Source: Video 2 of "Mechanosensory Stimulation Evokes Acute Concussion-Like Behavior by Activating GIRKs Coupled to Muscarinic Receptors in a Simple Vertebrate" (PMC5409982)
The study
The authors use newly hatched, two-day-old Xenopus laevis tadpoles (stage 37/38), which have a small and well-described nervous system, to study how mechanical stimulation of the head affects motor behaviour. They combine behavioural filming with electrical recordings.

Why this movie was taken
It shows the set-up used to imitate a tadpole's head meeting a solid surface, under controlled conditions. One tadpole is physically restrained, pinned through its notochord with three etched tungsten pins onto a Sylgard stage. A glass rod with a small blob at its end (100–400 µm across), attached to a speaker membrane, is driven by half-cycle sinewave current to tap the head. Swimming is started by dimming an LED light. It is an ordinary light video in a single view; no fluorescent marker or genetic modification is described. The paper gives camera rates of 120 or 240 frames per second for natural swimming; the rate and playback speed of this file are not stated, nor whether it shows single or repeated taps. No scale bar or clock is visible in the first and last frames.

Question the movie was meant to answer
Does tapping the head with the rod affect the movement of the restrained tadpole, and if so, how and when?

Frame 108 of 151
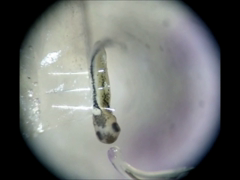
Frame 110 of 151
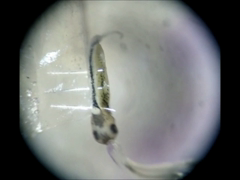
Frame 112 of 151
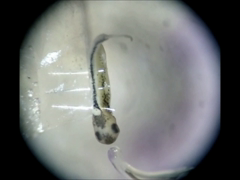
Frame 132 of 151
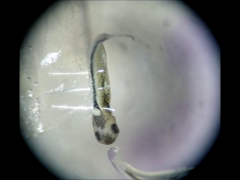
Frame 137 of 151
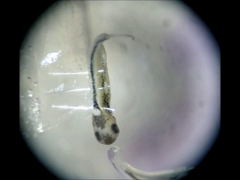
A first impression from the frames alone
Self-sustained swimming ends within about two frames of one very brief snout contact and does not resume. Seen: the rear trunk is still bent at frame 108, the blob overlaps the snout only around frame 110, and by frame 112 the tail is close to its resting right-angle bend, where it stays through the live frames. Established knowledge: sustained head pressure can stop swimming through trigeminal neurons and GABAergic hindbrain neurons. Inference: a brief impact, shorter than typical pressure stimuli, may be enough to switch the rhythm off. Once it has failed, nothing visible restarts it. One trial cannot exclude spontaneous stopping.

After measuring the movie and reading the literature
One head tap stops a tadpole swimming
In the one trial filmed, a pinned young frog tadpole stops swimming as a glass rod briefly taps its snout and stays still until the clip freezes, which is the effect the source paper was written to explain.

What cannot be tested comes first: there is one tadpole, one bout and one tap, with no sham tap, no untapped bout and no time scale. Cause and mechanism are therefore inferred; only the sequence of events is seen.

The tadpole is pinned, its tail bent at rest. Dimming the light starts swimming. A glass rod then touches the snout and the animal stops: 1 of 1. Because the file repeats many frames, contact is a single distinct image, 110 and 111. The rod region rises from about 0.9 to 8.2 grey levels and returns to 1.0 at frame 112. Change between distinct frames falls in the tail from a median of 5.10 (36 pairs) to 0.45 (13 pairs), without overlap, and in the head from 5.17 to 0.50. Movement did not decline before the tap.

Several measurements narrow the claim. A small movement remains between 112 and 113, so full stillness starts at about 113-115. The biggest changes coincide with contact itself and may be a passive push. Most of the slow drift after the stop is image-wide, not the body settling, as I first wrote. The clip freezes from about 136 and then resembles its opening, so non-resumption is shown only to about frame 134.

In the other movie, one of two drops ends with the animal plainly still at the dish wall. In the second it is still moving when the clip ends.

The source paper contains the finding. Its Video 2 legend states it, and 70 single taps in 21 tadpoles are reported: 34 stopped swimming within 1 s and 36 did not, with a range up to 46.6 s (Fig. 1B). An abrupt stop is thus common but not the rule.

The first reader's inference that a brief impact can end the rhythm is supported by the paper. The GABA pathway is not favoured: a GABA-A blocker did not prevent stopping in 6 tadpoles, while muscarinic blockers weakened or blocked it. Those drug tests used electrical head stimulation, so they do not settle the pathway for a rod tap. The authors propose trigeminal touch endings, cholinergic cells and GIRK potassium channels in swim-driving neurons. Restart thresholds stayed raised for more than 10 minutes, again after electrical stimulation.

Of the suggested follow-ups, nerve recording, trigeminal work and a GABA-A blocker are in the paper in some form. I found no sham taps in the passages read. The nearest other papers opened model stopping by head pressure through GABA. Nothing is left as new. Whether this stop precedes the 343 ms current onset cannot be judged without a time base.

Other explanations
(1) Tap acting through the GABAergic head-pressure pathway, the first reader's suggestion: about 0.15. For: it stops swimming in earlier work as cited by models; slow taps gave mixed excitatory and inhibitory potentials (Fig. 2A). Against: the GABA-A blocker SR95531 did not prevent stopping by electrical head stimulation in 6 tadpoles (Fig. 3G,H). That blocker result was reported for electrical pulses, not rod taps, so the pathway is not excluded for this clip.
(2) Tap acting through some other or mixed fast route: about 0.12, since the mean GIRK onset is 343 ms while the shortest single-tap stop is 0.08 s.
(3) Spontaneous end of the bout at that moment: about 0.1. For: single trial, no control, chosen clip. Against: no decline in movement beforehand.
(4) Mechanical blocking by the rod, or an edit at the stop: about 0.03 together. Against: the rod is back by frame 112 and the distant tail stays still; frames keep live noise until about 134. An unseen cut between 109 and 113 cannot be fully excluded.

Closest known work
PMC5409982 (opened): the same experiment, result and mechanism study; the finding adds nothing to it. PMC8699619 (opened at passages): tadpoles usually stop on bumping into something, modelled with head-pressure neurons and GABAergic MHR cells; differs in a 0.4 s drive and in being a model. PMC4732667 (opened at passages): model in which five GABA-A potentials reliably stop the rhythm and one delivered to all dINs stops it in 25% of simulations; same idea of a brief input, different pathway. PMC6401594: seen in search only. Left as new: nothing.

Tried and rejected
Repeated, frozen and looped frames. Rod movement at other times: none after the light transient of about 36-48. Run-down of swimming before the tap: none found. Body settling after the stop: mostly rejected as image-wide drift. Second drop of Video 1 as a repeat: rejected, still moving at the end. Delay in seconds and beat frequency: not measurable with repeated frames and unknown rate.

